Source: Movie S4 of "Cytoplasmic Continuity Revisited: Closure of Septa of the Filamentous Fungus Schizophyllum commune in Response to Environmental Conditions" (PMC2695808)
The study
Hyphae of this basidiomycete are divided into compartments by septa, cross-walls with a central pore. The authors destroy single compartments of living hyphae with a laser and film the neighbouring compartment to assess whether the pore between them is open or closed.

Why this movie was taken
It is one of six example movies of such cuts. Strain 4-8 was grown in a glass-bottom dish, usually in a thin agarose layer of minimal medium with glucose under liquid medium; the exact condition and which septum is tested are not stated for this movie. Light microscopy on a PALM CombiSystem, single panel, no fluorescent marker described; the blue tint is not a reporter. Cuts were made within 30 µm of a septum. The coloured squares, green circle and blue dot appear to be software overlays, not cell structures; their meaning is not stated for this movie. The view may shift. Scale bar 30 µm. Frame interval not given; many frames are repeats.

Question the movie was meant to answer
After one compartment is damaged, do the contents of the adjacent compartment move or not, and if so how much and for how long?

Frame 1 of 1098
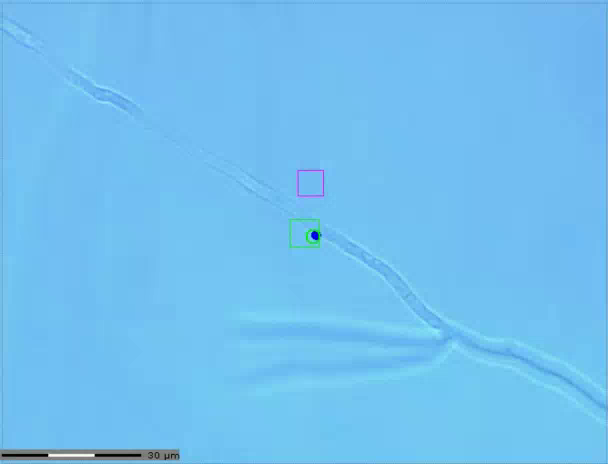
This is a living hypha of Schizophyllum commune, a walled tube a few micrometres wide that is divided into compartments by septa. In basidiomycetes each septum typically has a barrel-shaped central dolipore, flanked by perforated membrane caps. An open pore lets cytosol and even organelles pass between compartments, so the mycelium can share resources, but the same opening becomes a liability when a neighbour bursts. Turgor presses the cytoplasm against the wall. Rupturing one compartment drops its pressure to that of the medium, so an intact neighbour should be driven through the septum toward the wound if the pore is open, and should stay put if it is closed or plugs quickly. The laser cut is therefore a pressure test of the pore.

For now the hypha shows no obvious breach or spilled cytoplasm. Between the overlays and the branch point it has a continuous outline and contains rounded bodies, probably vacuoles, which can serve as natural tracers of flow. Two blurred processes, probably branches, leave the focal plane at the junction. The hypha also fades on the other side of the overlays, more likely from focus than from emptying, since its contrast returns farther along. I cannot place the septum with confidence, and one frame cannot show whether the contents are already streaming.

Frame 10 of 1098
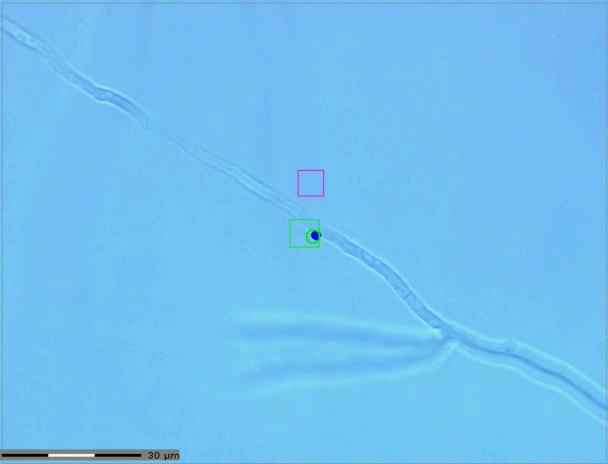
The hypha is still in its resting state. Its rounded bodies between the overlays and the branch point keep their positions, the tube keeps its width, and no cytoplasm spills out, so I see no sign that a compartment has lost turgor. This is the baseline against which any later flow can be judged, but it says nothing yet about the pore, because without a pressure difference contents can stay put whether it is open or closed.

The stretch beyond the overlays now shows two continuous walls linking it to the farther part of the hypha. This apparent gain is the video image sharpening after its first frames, not refilling, so the earlier fading was partly compression as well as probable defocus. A faint transverse line has also become clearer shortly before the branch point. It could be a septum, but the edge of a vacuole spanning the tube would look similar.

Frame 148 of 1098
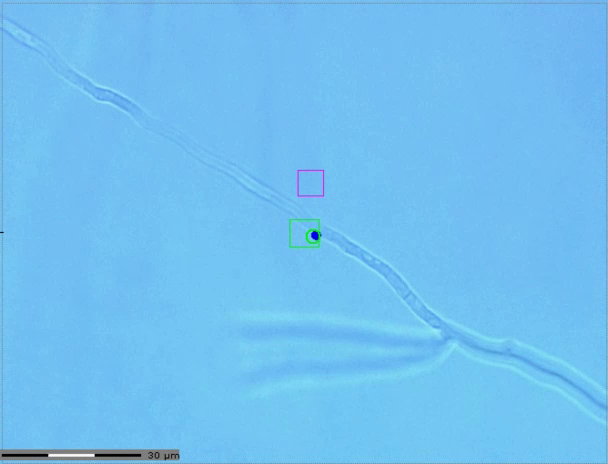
The hypha stays intact and pressurised as far as its shape can tell. The tube neither narrows nor leaks, and the rounded bodies between the overlays and the branch point hold their places throughout. No bulk flow is therefore visible through this stretch, and nothing suggests that the laser has breached a compartment yet. Because many frames are repeats, this stillness may cover only a short real time, so slow drift or growth cannot be ruled out.

The faint transverse line before the branch point also persists in the same place. That fits a septum, which is anchored to the wall, but a resting vacuole would look just as stable. A cut could separate the two: if the contents start to move, a cross-wall should stay fixed while a vacuole edge would be carried along or deformed. Until then, the state of the pore remains untested.

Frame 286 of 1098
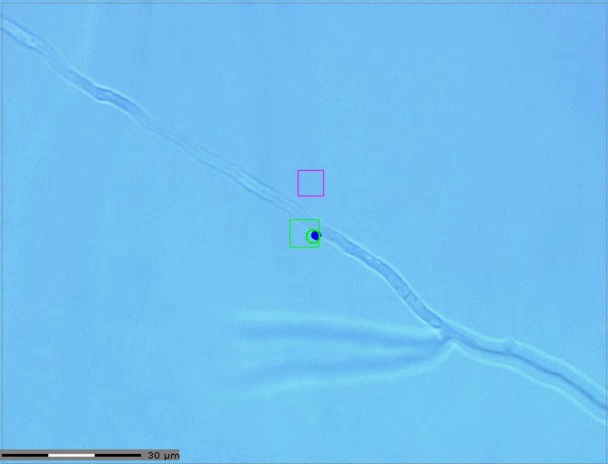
The hypha remains in its resting state, with no sign of a breach. The tube keeps its width, no cytoplasm appears outside the wall, and the larger rounded bodies before the branch point show no consistent displacement toward either end. A burst compartment beside an open pore should push its neighbour's contents in one direction, toward the wound, and nothing like that occurs here.

Near the overlays, the cytoplasm looks somewhat smoother than before. Small vacuoles may have shifted or changed shape locally, as they do in living hyphae, but slight defocus or compression would blur them equally well, so I do not count this as flow. The transverse line before the branch point stays put, which still does not separate a septum from a resting vacuole edge. The pore remains untested.

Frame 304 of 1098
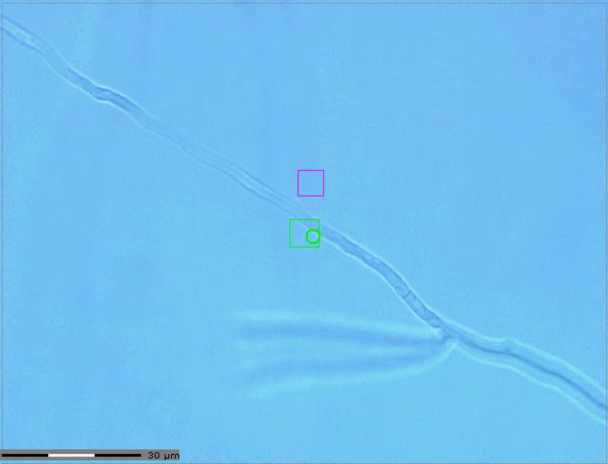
The hypha still behaves as an intact, pressurised tube. Its walls keep their spacing, no cytoplasm emerges beside it, and the vacuole-like bodies before the branch point make no sustained move in either direction. The transverse line there also stays put, so it could still be either a septum or a vacuole edge.

The dot beside the hypha disappears partway through this interval, but as a software mark it is not released cell material. Its removal leaves the nearby wall easier to see, with no visible gap or collapse. The mark may be connected with aiming or preparing the laser, though that is a guess, and its loss does not show that a cut was made. The out-of-focus branches change slightly in sharpness, which fits a small focus shift better than a loss of turgor.

Without a visible breach, this stillness remains baseline and cannot be taken as evidence of a closed pore.

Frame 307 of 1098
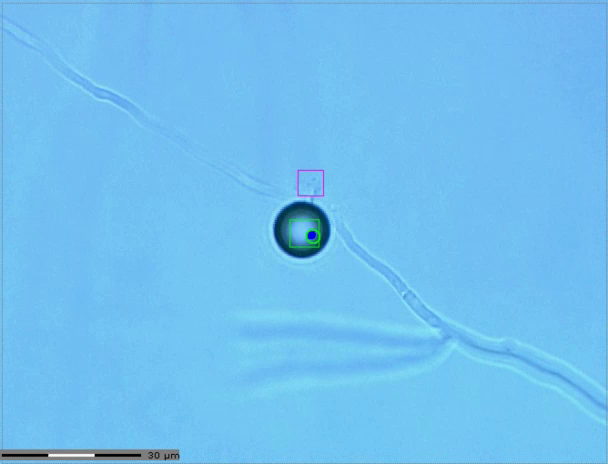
The laser has ruptured the hypha, and the neighbour has probably begun to spill through the septum. A bubble about 12 µm across, probably gas or vapour from laser heating, sits at the cut, with small particles beside it that are probably expelled cytoplasm or wall debris. Between the wound and the transverse line the tube has narrowed by about 15% and lost most of its visible vacuole detail, as expected when a compartment loses turgor and its elastic wall recoils. The segment beyond the line keeps its width in the same image, so focus does not explain the narrowing.

The transverse line stays anchored about 25 µm from the cut and now separates a slack segment from a full one, which strongly favours a septum. It was straight before and now bows slightly toward the wound, as pressure on one side would make it.

Just on the wound side of it, a small, clear, bright patch about 1 µm long has appeared that was absent before the cut. Fluid squirting through an open pore would produce this. One image cannot exclude a gap opening as the damaged cytoplasm recoils from the septum, so its growth or stillness is the next test.

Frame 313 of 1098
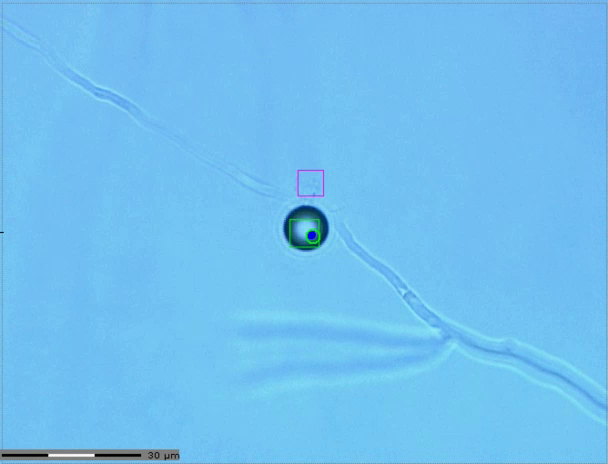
The neighbouring compartment is losing a little of its contents through the septum while keeping its turgor. The clear patch on the wound side of the cross-wall has lengthened from about 1.4 to 2.3 µm and tapers toward the cut along one side of the tube. It grows outward from the septum, the direction expected of fluid driven through an open pore by the neighbour's pressure. Behind the septum a pale, vacuole-like profile lies nearly 1 µm closer to the cross-wall than before, so the contents there are probably following.

The leak is small. The neighbour keeps its width, the septum still bows toward the wound, and no large body crosses. A freely draining compartment should slacken, so the pore is probably narrow or already partly obstructed.

The damaged segment stays narrow. At the cut, the bubble shrinks from about 12 to 10 µm across, losing nearly half its volume. Pure vapour should collapse almost at once, so it is probably gas dissolving into the medium. The expelled particles also fade, probably by dispersing or leaving focus.

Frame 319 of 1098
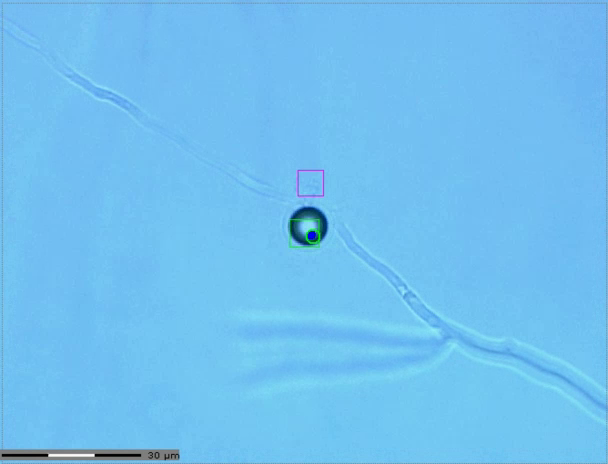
The slow spill through the septum continues. The clear region on the wound side now reaches about 2.7 µm from the cross-wall, up from about 2.3 µm, and fills more of the tube's width at the septum. The older, denser remnants of the burst compartment lie ahead of it, so incoming fluid is probably pushing them toward the open end. The pore was therefore probably open when the neighbour was cut.

The neighbour is nonetheless far from emptied. Its width does not change, the septum stays bowed toward the wound, and the vacuole-like profile behind the cross-wall creeps only about another 0.2 µm closer. What crosses looks like clear fluid, either cytosol or vacuolar sap, with no recognisable large organelle.

At the cut the bubble shrinks again, from about 10 to 8.5 µm, losing roughly a third of its volume, which supports dissolving gas. Its edge nearest the damaged segment barely moves while the far side retreats, so it may be stuck to the torn hypha. The expelled particles fade further.

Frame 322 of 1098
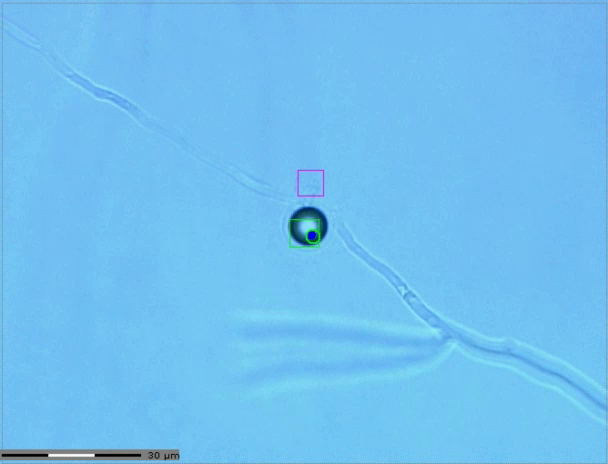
The spill shows no visible advance over this interval. The clear region stays at about 2.7 µm from the septum, the vacuole-like bodies keep their places behind it, and the neighbouring compartment stays wider than the damaged segment.

This does not mean that the pore has closed. The gas bubble, which had been shrinking steadily as it probably dissolved, stays at about 8.5 µm, and the expelled debris is also unchanged. A bubble this small should keep losing gas, so its pause suggests that these are repeated images covering little real time. The bubble therefore serves as a rough clock: a halt of the clear front becomes informative only once the bubble has visibly shrunk further.

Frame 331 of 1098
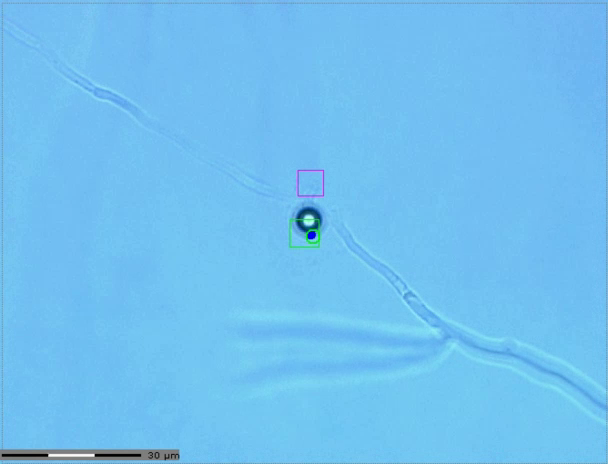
The septum is letting through a further small volume, and real time has clearly passed. The gas bubble shrinks in steps from about 8.5 to 5.5 µm, losing roughly 70% of its volume as it probably dissolves. Over the same images the clear region on the wound side lengthens from about 2.7 to 3.9 µm and comes to span the tube, ending at a faint transverse boundary. A second faint boundary ahead of it moves the same way, toward the cut. A focus change could make outlines clearer but would not carry them along the tube while the septum stays put, so this is probably fluid crossing the pore and displacing remnants of the burst compartment.

The neighbour pays little for it. The vacuole-like profile behind the septum moves only a few tenths of a micrometre closer, the tube keeps its width, and the bodies near the branch point stay. A freely open pore should have drained it visibly by now, so the opening is probably small or being obstructed.

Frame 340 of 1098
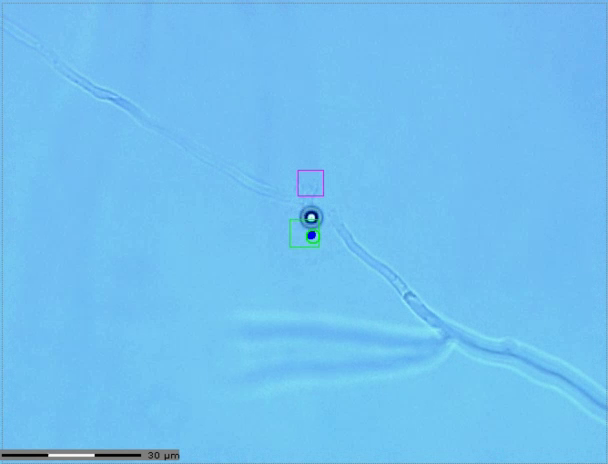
The spill through the septum is slowing. The clear region on the wound side lengthens only from about 3.9 to 4.2 µm while the bubble shrinks in steps from about 5.5 to 3 µm, leaving out the faint ring around it, which is probably an optical fringe. The previous, comparable loss of bubble diameter brought about 1.2 µm of advance. The farther boundary and the older remnants ahead also keep sliding toward the cut.

Two causes could slow the flow: a fall in the neighbour's pressure, or a pore that is closing. The neighbour keeps its full width and the septum still bows toward the wound, so pressure probably remains and closure is the better reading. The vacuole-like profile behind the septum has nearly stopped about 1 µm from it.

The damaged segment remains narrow and contains only this clear fluid and its own remnants. The bubble retreats toward the line of the hypha, so it probably still clings to the torn end. Faint debris beside the cut is slightly easier to see, more likely uncovered by the shrinking bubble than newly expelled.

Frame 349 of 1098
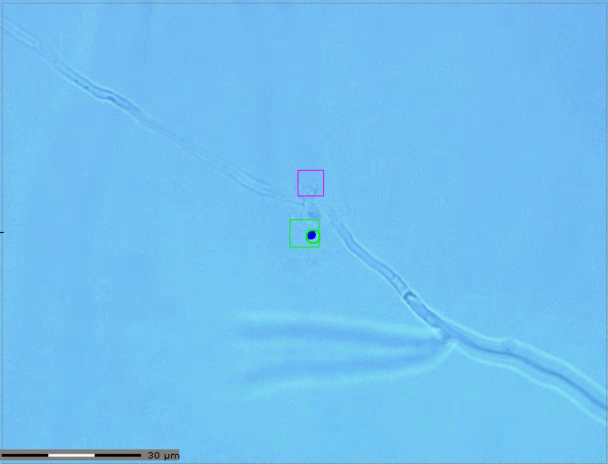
The spill is nearly over as the gas bubble disappears. The clear region on the wound side now reaches about 4.5 µm from the septum, only a few tenths of a micrometre more than before, while the boundary ahead of it still drifts toward the cut. This continued slowing, with the neighbour at full width and its septum still bowed toward the wound, fits a pore that was open when the laser struck and has been closing since.

The volume lost is small. In a lumen about 1.5 µm wide, the clear column amounts to less than 10 µm³, which corresponds to roughly 2 µm of the neighbour's length, though more could have passed ahead of it unseen.

The bubble leaves only a faint smudge, probably debris, which completes the dissolution seen earlier and exposes the wound: the hypha is severed, with a gap of roughly 8 µm between its torn ends. The stretch beyond the cut stays thin and pale without the bubble, which fits lost turgor there too, although it may simply lie out of focus. With the bubble gone, its use as a clock ends.

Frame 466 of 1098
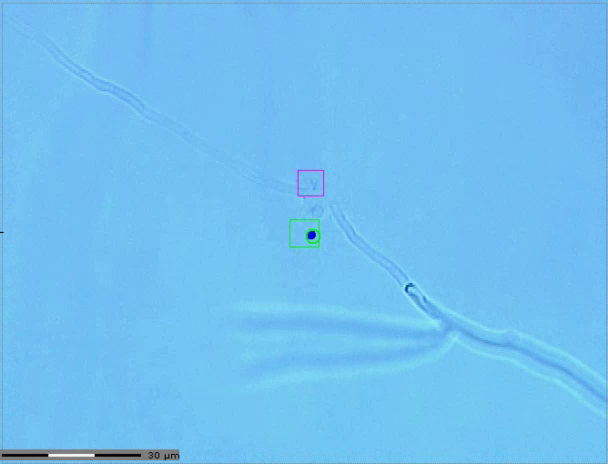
The pore has now effectively closed, leaving a full, pressurised compartment against an open, dead one. Early in this interval the clear region on the wound side creeps to about 4.9 µm from the septum and then stops. The farther boundary halts as well, about 10 µm from the septum, and both stay for the rest of the stretch in which they can be seen. The neighbour keeps its width and its septum stays bowed toward the wound, so the flow probably stopped because the path was blocked rather than because pressure ran out.

The cross-wall stands out as a dark cap curving toward the wound, the shape expected if turgor presses on the septum or on material against it. It darkens long after the front has stopped, while its position holds. Material may be collecting at the pore, but a slow focus drift could account for the darkening, so I would not read it as a plug.

Behind the cap, vacuole-like outlines rearrange, and one slides about 2 µm toward the septum without crossing it. Late on, the whole hypha, branches included, shifts together, which is movement of the sample or view, and the outlines in the damaged segment fade with focus.

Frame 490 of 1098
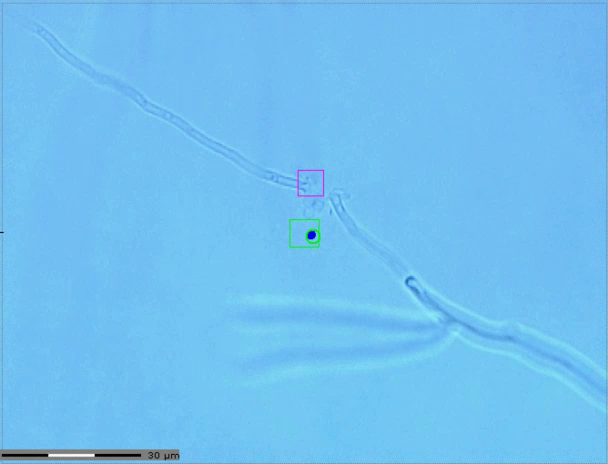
The severed hypha shows no new response here. A focus change brings the wound and the hypha beyond it into view, and the septum still shows no sign of letting its neighbour drain. The far stretch now resolves as a continuous tube about 2 µm wide, about as narrow as the damaged segment, so much of its earlier thinness and paleness was defocus. Its torn end is open, with a few small bodies just inside that do not stream out. They are probably organelle remnants or vacuoles, and they cannot show whether this side still has turgor. The frayed material at both ends is probably ripped wall, newly sharp rather than newly formed.

The curved dark cap persists, still attached near the same place before the branch point. Its small shift is no larger than the drift and refocusing around it. Behind it the neighbour blurs, which hides its vacuoles, so unchanged contents there count for less; yet the damaged segment stays clear, which argues against bulk leakage.

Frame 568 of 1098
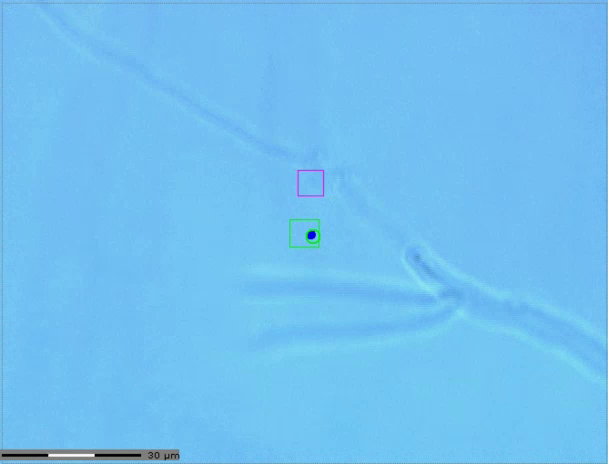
The septum still appears to hold the neighbouring compartment back, although by the end focus is too poor to test this well. While the damaged segment remains readable, it stays narrow and clear, and no stream crosses toward the torn end. The rounded end of the filled compartment stays about 12 µm from the branch point even as the hypha and its branches shift together by several micrometres, so this is movement of the sample or view rather than the septum yielding.

The dark cap gradually softens into a rounded outline with a small dark spot inside. The spot lies near where a septal pore and its plug could be, but it emerges as focus drifts and then blurs with everything else, so a vacuole or an optical effect is as likely. The cap's darkness clearly depends on focus. Its curve is better supported, because the septum bowed toward the wound at the cut, while the neighbour's image stayed unchanged in width. The final blur hides the vacuoles, so a slow leak could now go unseen.

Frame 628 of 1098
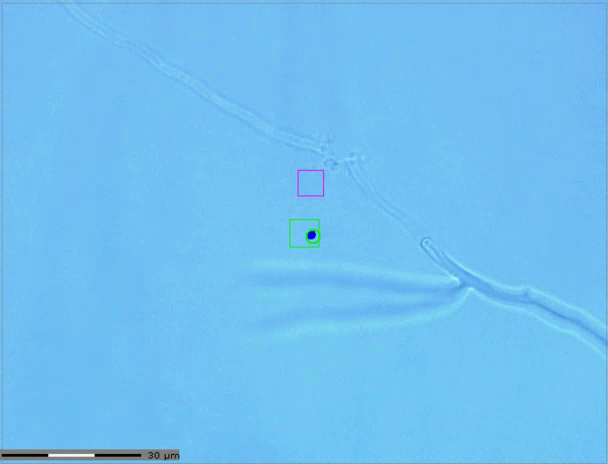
The severed hypha still shows a sharp boundary between the filled and the burst compartment once focus returns, so the septum has not visibly given way. The filled side ends in a rounded cap about 12 µm from the branch point, as before, while the segment between the cap and the torn end stays thin and pale, with no vacuoles or dense cytoplasm in it. No cytoplasm collects at the wound. The cap, branches and torn ends shift together by a few micrometres, which is sample or view movement rather than flow.

Near the cap the walls of the filled tube now lie about 2.3 µm apart, against about 1.6 µm in the damaged segment, so the great breadth seen under blur was optical. The difference still fits a neighbour that has kept some turgor, but the damaged segment is not equally in focus, so it is weak evidence here. The filled end also looks paler than the hypha past the branch, perhaps a vacuole, perhaps some slow loss. A pore that has closed remains the best reading, but a small, clear leak during the blurred stretch cannot be excluded.

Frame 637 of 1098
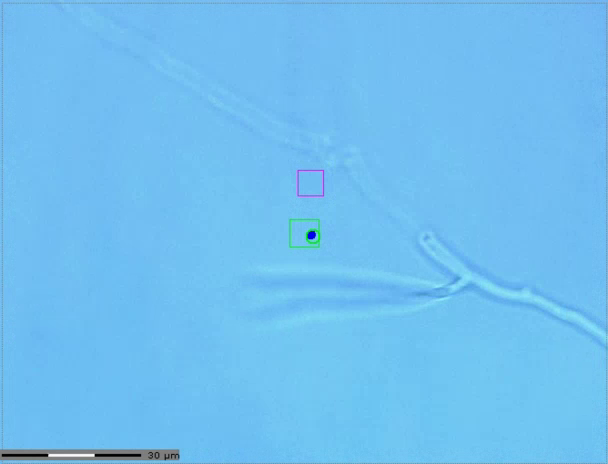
The septum shows no change in its hold on the filled compartment; what changes is the focal plane, which swings abruptly late in this interval. The rounded end stays about 12 µm from the branch point, and no material appears between it and the wound. The damaged segment fades nearly from view, so a slow leak there could again go unseen.

The refocusing corrects the last note: the filled hypha past the branch turns from darker to brighter than its surroundings within moments, so the paler end near the septum cannot be taken as a sign of slow loss. Contents cannot be judged from brightness here, because the hypha acts like a small cylindrical lens.

The small dark spot inside the rounded end returns close to where it appeared before. A real body, such as a vacuole or plugged pore apparatus, is therefore possible, though the same optical effect could recur. One branch now resolves near its base, confirming that it rises or dips out of the plane of the main hypha.

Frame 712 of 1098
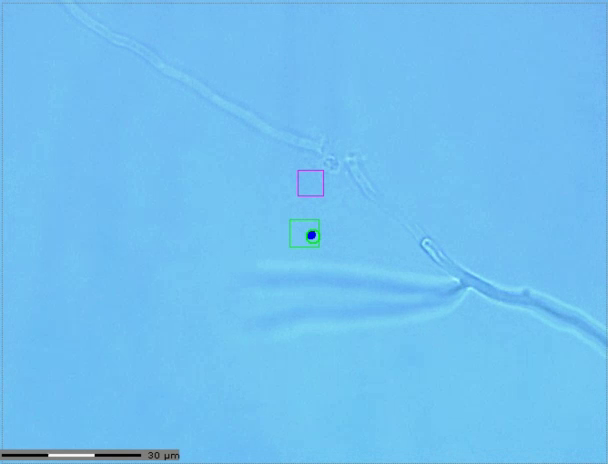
The septum still separates a filled compartment from an empty one, and as focus sweeps back the damaged segment can be checked again. Midway through the interval it resolves as two parallel walls around a clear lumen all the way from the rounded end to the tear. No vacuoles or cytoplasm have visibly accumulated there or at the open end, so there was no substantial leak of visible contents while it was blurred; clear fluid could still have escaped unseen. The rounded end remains about 12 µm from the branch point, consistent with a septum anchored in the wall and a closed or plugged pore.

The dark spot inside that end turns bright and then gives way to a pale outlined interior as focus changes, so it is poor evidence for a plug. The wavy inner outline behind it is probably a vacuole edge. A small bump past the branch sharpens without growing, perhaps an arrested or very young branch.

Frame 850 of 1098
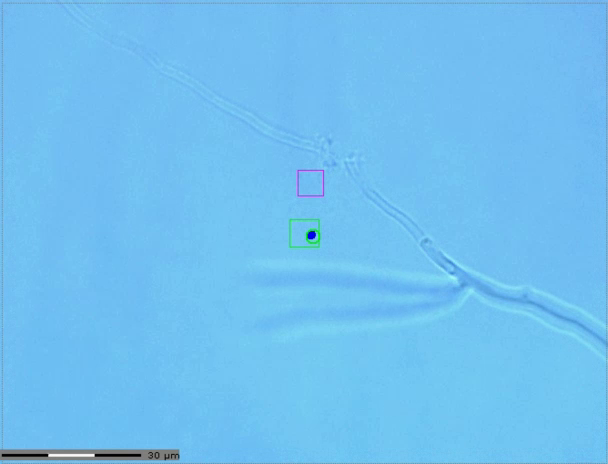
The septum continues to separate filled from empty hypha, and this is one of the clearest views of the boundary so far. The damaged segment sharpens into two parallel walls around a clear lumen, traceable from the rounded end to near the tear, with no vacuoles or cytoplasm inside and no refilling. The rounded end stays about 12 µm from the branch point. That late stillness fits a pore that remains closed or plugged, though if the neighbour had already lost its pressure, nothing would be left to drive flow.

Behind the septum, the pale interior gives way to elongated darker bodies with outlines between them, probably vacuoles and the cytoplasm separating them. They reappear and fade in step with the sharpness of the damaged walls, so focus explains most of this; some slow vacuole rearrangement is possible. None crosses the septum. Their presence argues against my earlier suggestion that this end might have been slowly emptied.

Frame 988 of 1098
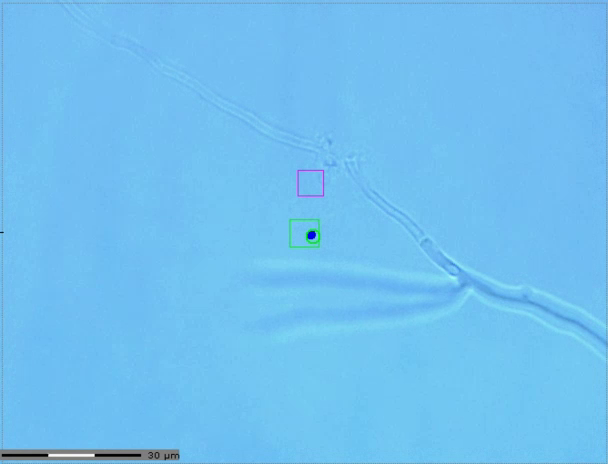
The compartment behind the septum is still rearranging its interior without losing contents to the wound. Early in this interval the elongated bodies there change outline: a rounded, vacuole-like profile becomes distinct beside the branch point, while the stretch between it and the septum looks smoother. It then changes little. The walls of the damaged segment and the blurred branches keep nearly the same sharpness, so focus explains this less easily than before, and the slow vacuole rearrangement I raised last time becomes more likely. The vacuole may be rounding up or shifting by about a micrometre, but if anything away from the cut, opposite to the direction a leak would carry it.

The septum stays about 12 µm from the branch point, and the damaged segment remains a clear, narrow tube with nothing gathering at its torn end. A pore that is closed or plugged remains the best reading. Vacuole movement hints that the neighbour is alive, but passive motion could look similar, and its remaining turgor cannot be judged.

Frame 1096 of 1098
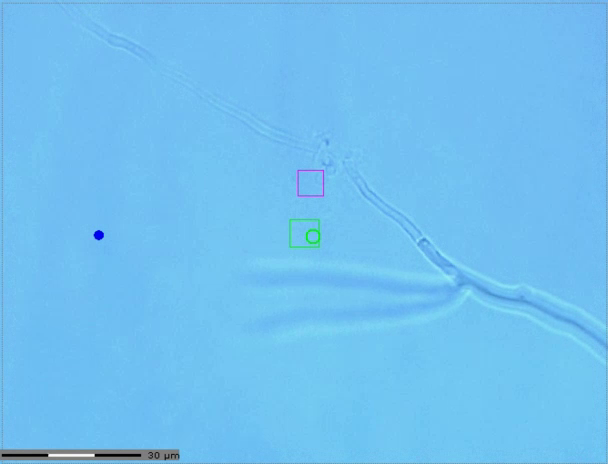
The septum still separates the two compartments at the end of the movie. The damaged segment remains a clear, narrow tube, with no vacuoles or cytoplasm gathering on the wound side or at the torn end, and the filled end stays about 12 µm from the branch point.

Behind the septum, the cap darkens and a small rounded profile becomes visible just inside it, while the vacuole beside the branch point loses its distinct outline. The walls of the damaged segment gain contrast and the hypha across the wound fades at the same time, so a focus shift explains most of this. It also makes my earlier reading of slow vacuole rearrangement less secure.

Overall, the neighbour made a small, slowing spill just after the cut: clear fluid spread about 5 µm along the damaged segment and then stopped, while the neighbour kept its width and its vacuole-like bodies. The pore was therefore probably open at first and closed soon after. The late stillness fits lasting closure, although a very slow leak of clear fluid would go unseen and the neighbour's remaining turgor is unknown.

